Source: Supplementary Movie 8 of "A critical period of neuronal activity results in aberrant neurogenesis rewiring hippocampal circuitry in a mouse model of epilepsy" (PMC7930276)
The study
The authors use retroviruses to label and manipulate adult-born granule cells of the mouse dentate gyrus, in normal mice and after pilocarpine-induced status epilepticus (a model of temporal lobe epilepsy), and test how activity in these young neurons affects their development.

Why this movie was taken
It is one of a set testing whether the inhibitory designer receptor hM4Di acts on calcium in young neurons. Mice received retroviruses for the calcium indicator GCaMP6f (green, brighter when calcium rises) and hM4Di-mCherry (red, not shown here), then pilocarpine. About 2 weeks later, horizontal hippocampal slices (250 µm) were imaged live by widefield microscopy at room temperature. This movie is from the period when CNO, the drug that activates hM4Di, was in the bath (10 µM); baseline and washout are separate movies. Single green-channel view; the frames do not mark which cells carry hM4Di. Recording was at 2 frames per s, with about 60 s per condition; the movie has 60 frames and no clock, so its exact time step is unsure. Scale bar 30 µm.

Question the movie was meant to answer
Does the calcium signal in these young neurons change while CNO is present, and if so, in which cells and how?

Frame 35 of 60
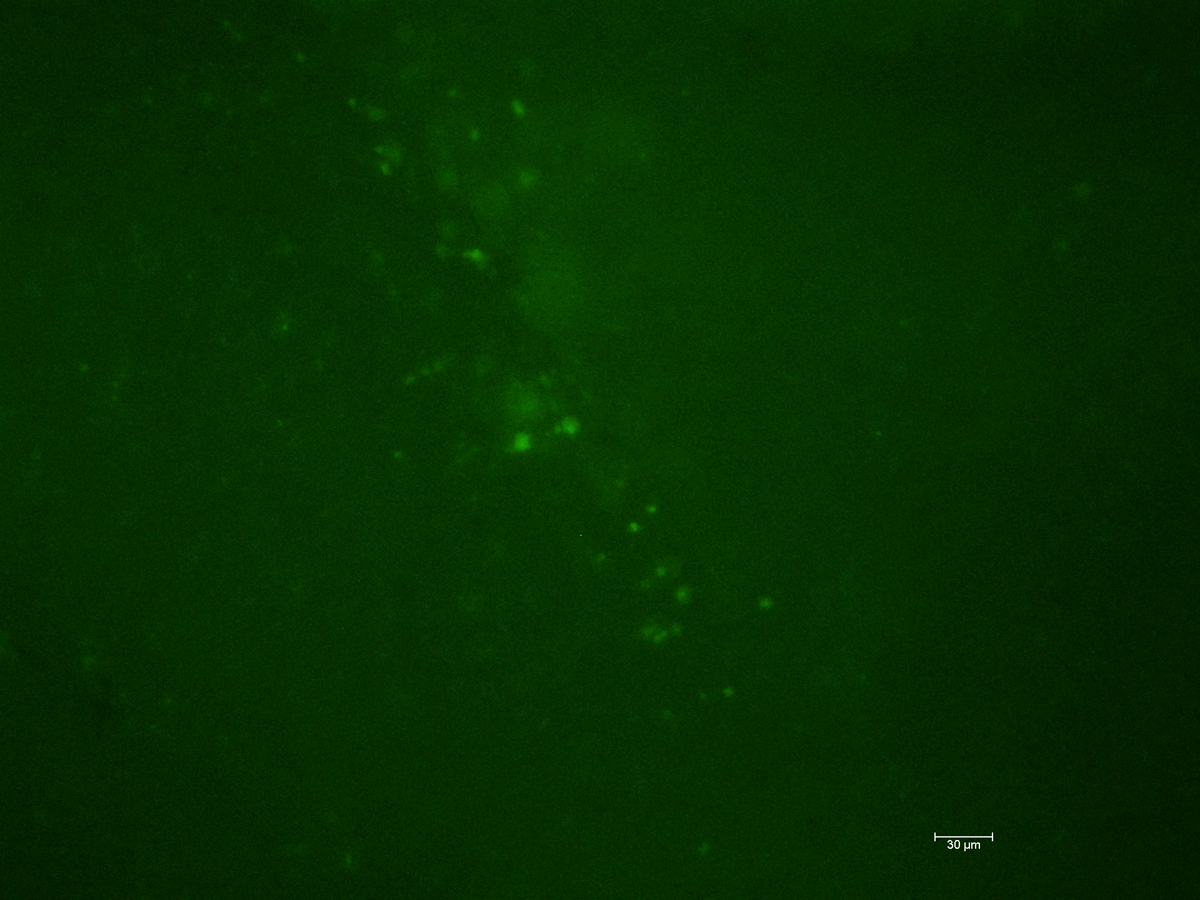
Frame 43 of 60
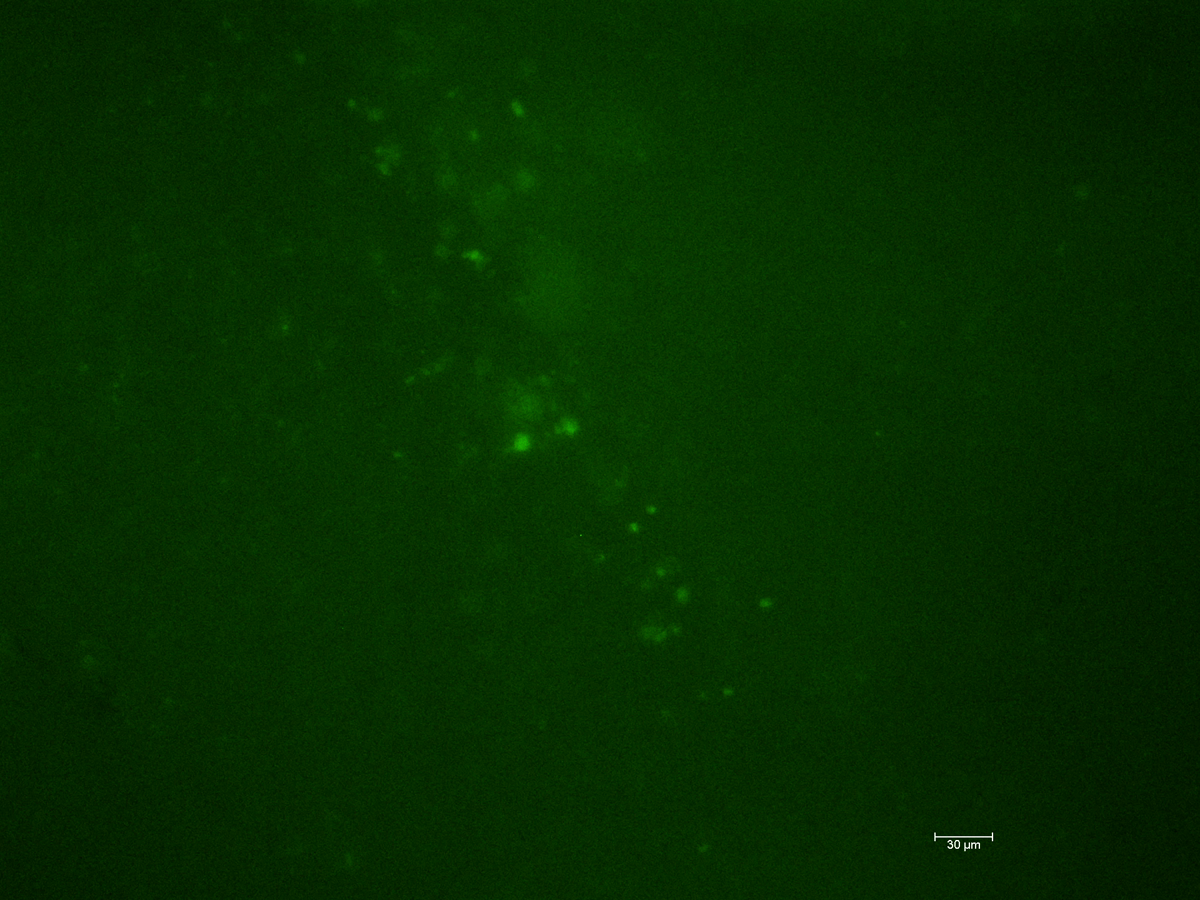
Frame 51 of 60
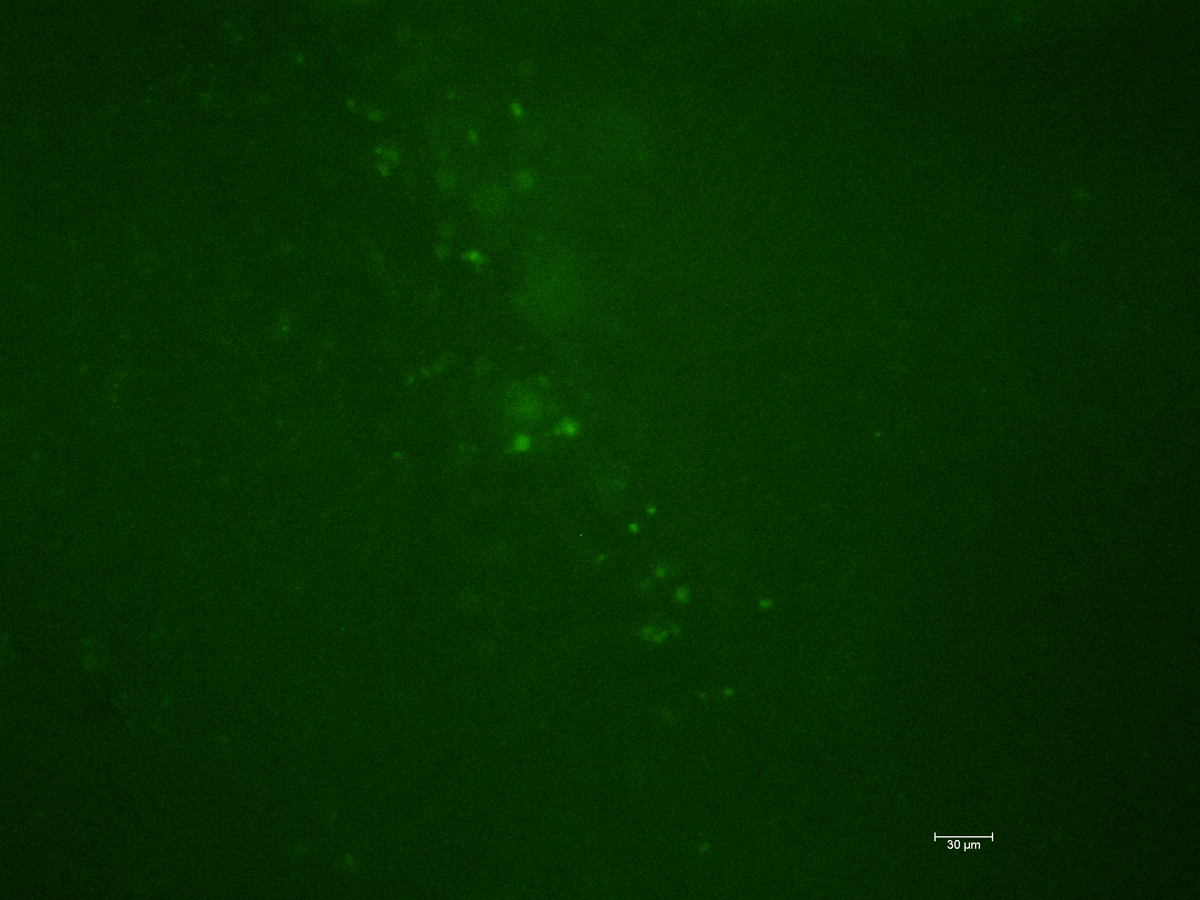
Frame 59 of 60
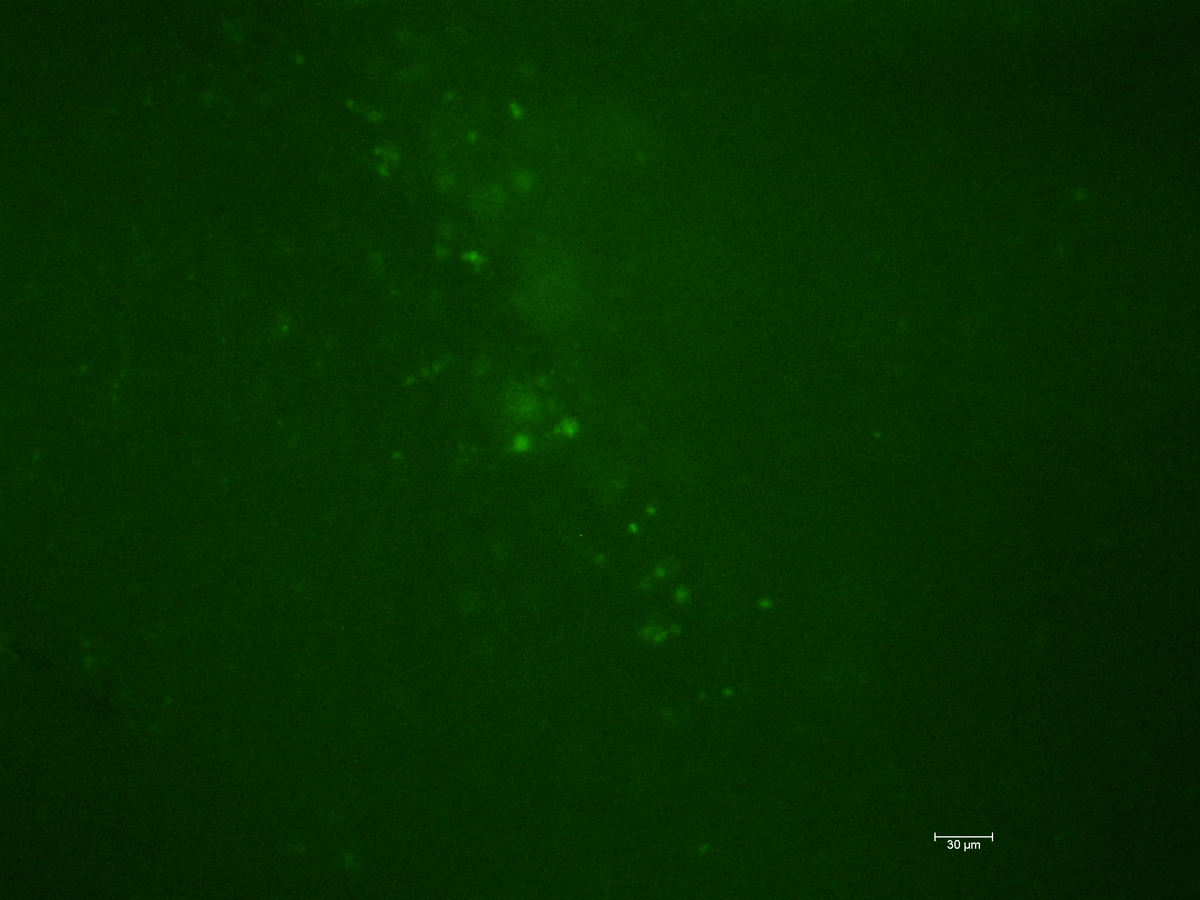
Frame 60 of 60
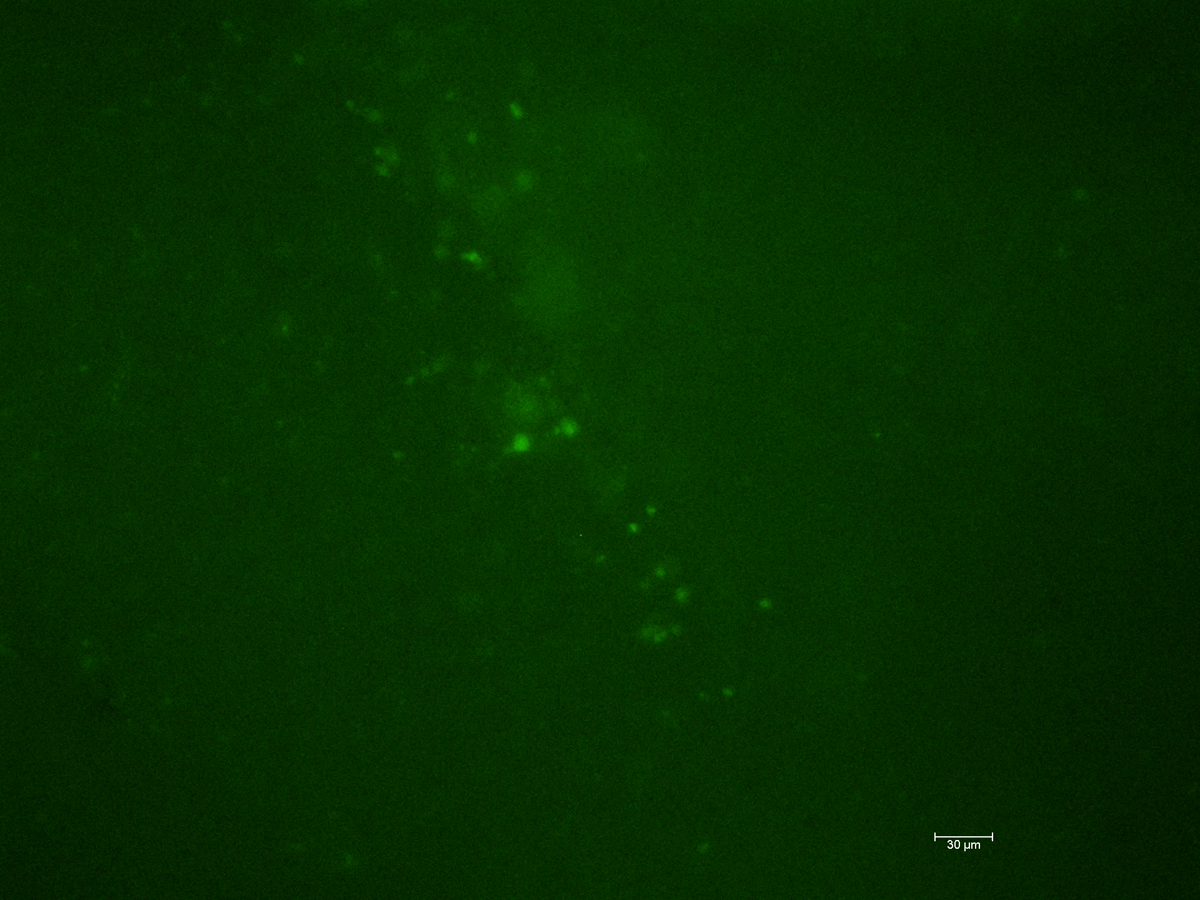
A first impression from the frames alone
One young neuron carries a sustained calcium rhythm at the sampling limit that CNO does not stop and that restarts with shifted phase after a missed beat. Seen: soma and basal process rise and fall together about every second frame by roughly 10-20%, while the partner a few cell diameters away stays level. Near frame 51 a rise is missed, the signal falls further, and the alternation resumes with high and low frames swapped. The dimmer soma at frames 53 and 59 against 54 and 60 is visible. Known: very immature granule cells can oscillate through T-type calcium and BK channels (PMC7084234, cited in the notes). Inference: a raised calcium level is kept up by regular entry, from bursts or an intrinsic pacemaker, and the reset suggests an event-driven oscillator. The rhythm lies at the Nyquist limit, so the true frequency may be higher and the apparent period an alias. Regular activity in one adult-born cell after status epilepticus, without recruiting its neighbour, is not explained by the background.

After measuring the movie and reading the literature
One young neuron flickers on despite the drug
In a slice from a mouse that had status epilepticus, one newly born neuron stayed bright with calcium and flickered fast before, during and after the silencing drug, and for about 30 frames under the drug the flicker became almost regular, close to the fastest rate the recording could follow.

Three things could not be tested here: whether the cell carries hM4Di, its true rate, and what drives it. Within those limits, the first reader's observation holds. One young neuron, 1 of 49 bright spots, swings by 10-20% about every second frame from about frame 32. Its high-frequency variation is five times the next spot's, its process follows it, and clipping, motion, focus and the codec do not account for it. The indicator makes calcium the likely cause.

The other movies narrow the meaning. The same cell flickers in baseline and washout too (2 of 2), but irregularly: the signal decays for one to four frames and jumps back to a similar level. So CNO neither starts nor stops it. A neighbour shows what silencing looks like: five baseline transients, then none after one decaying at the start of CNO. The simplest inference is that the flickering cell lacks hM4Di. Its level relative to its partner did fall a little (1.52 to 1.36), which display scaling could explain.

Regular timing occurs in 1 of 3 movies. It beats shuffling (p=0.004) and trains built from the cell's own intervals (0 of 1500), but only narrowly beats block resampling of its own baseline (p=0.035; washout p=0.007). It is one episode, chosen after looking, so a lucky run remains possible.

The claimed reset is not established. High and low frames swap twice, at 36-37 and 50-51. A steady rhythm of 0.46 cycles per frame would swap about every 13 frames by beating with the camera. The unusually deep dip at frame 51 favours a skipped event, so the matter is open. The T-type/BK mechanism, known in younger rat granule cells, is untested; GABA-driven events are at least as likely, since the source finds this class of calcium activity mostly bicuculline-sensitive and not glutamate-dependent.

The paper already holds most of this. It reports raised calcium after pilocarpine, with small events at 21-25 per minute and about 0.13-0.15 dF/F (Fig. 5h,i; Fig. S9). If the movie step is 1 s, this cell's period is about 28 per minute, so it may simply be a clear member of that class. CNO-insensitive hM4Di-negative cells are in Fig. S10 as bars. A sham cell in Movie 1 alternates for five frames on a plateau, so fast flicker may not be special to epilepsy.

What remains is even spacing in one cell for about 29 frames, and a caution that a 'sustained' signal may be a train of events barely resolved at this sampling, as a referee feared.

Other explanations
1. Chance regular run of an irregular train (30%). For: 1 episode, 1 cell, picked after looking; irregular in 2 of 2 other movies; block p only 0.035 against baseline. Against: p=0.004 shuffle, 0 of 1500 own-interval trains, 0-2% of random-interval trains with CV 0.5-1.
2. Steady rhythm beating with the camera, rather than a reset, as the account of the phase swaps (50%). For: 0.462 cycles/frame predicts swaps about every 13 frames; they fall at 36-37 and 50-51. Against: frame 51 is unusually low (2.75 SD), as a skipped event would give; alternation with two imposed flips R2 0.77 v steady sine 0.69, but flips were chosen post hoc. Undecided; the reset is not shown.
3. CNO made the cell regular (10%). For: regular stretch only in the CNO movie. Against: n=1, level unchanged, flicker already at baseline.
4. T-type/BK intrinsic oscillator (20%, untested) or GABA-driven events (40%, untested). The source finds such events mostly bicuculline-sensitive and glutamate-independent as a group; TTX did not change them. For T-type/BK: PMC7084234; but there GABA lowers calcium.
5. Motion, focus, lamp, codec, clipping (<3%).
6. Damaged, calcium-loaded cell (10-15%): sustained brightness for, fast reversible rises against.

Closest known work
Nearest: PMC7930276 (source; passages and figures opened). Same: frequent small calcium events on a raised level in 2-week cells after pilocarpine, and CNO-insensitive hM4Di-negative cells. Left as new: near-even spacing for about 29 frames in 1 cell.
PMC7084234 (opened): about 8-day rat granule cells, T-type/BK membrane oscillations keep calcium raised. Differs: healthy rat, younger, membrane noise rather than a regular calcium alternation.
PMC3924035 (passages opened): neonatal granule cells with giant depolarizing potentials at more or less regular intervals near 0.1 Hz. Differs: slower, synchronous, neonatal.
Not opened (abstract openings only): PMC11974363 (Cav3.2 in granule cell excitability), PMC10998915 (GCaMP6s, not 6f, in dentate causes seizures).
Six searches showed no report of this rhythm; titles and abstracts only, so absence is weak evidence.

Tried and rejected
Clipping, motion, focus; codec cycle; lamp flicker; rhythm shared by other cells (0 of 48 others at comparable amplitude; one nearby diffuse spot has autocorrelation -0.48 at SD 0.81, near the noise range); rhythm stable across conditions (0 of 2); CNO lowering this cell's level (the partner rose more, so cell/partner ratio went 1.52 to 1.36 to 1.41, a check: a modest relative fall cannot be excluded because display scaling may differ between movies). Steady sawtooth R2 0.64, worse than a sine. Time step not fixed: 60 frames fit 30 s at 0.5 s or 60 s at 1 s.

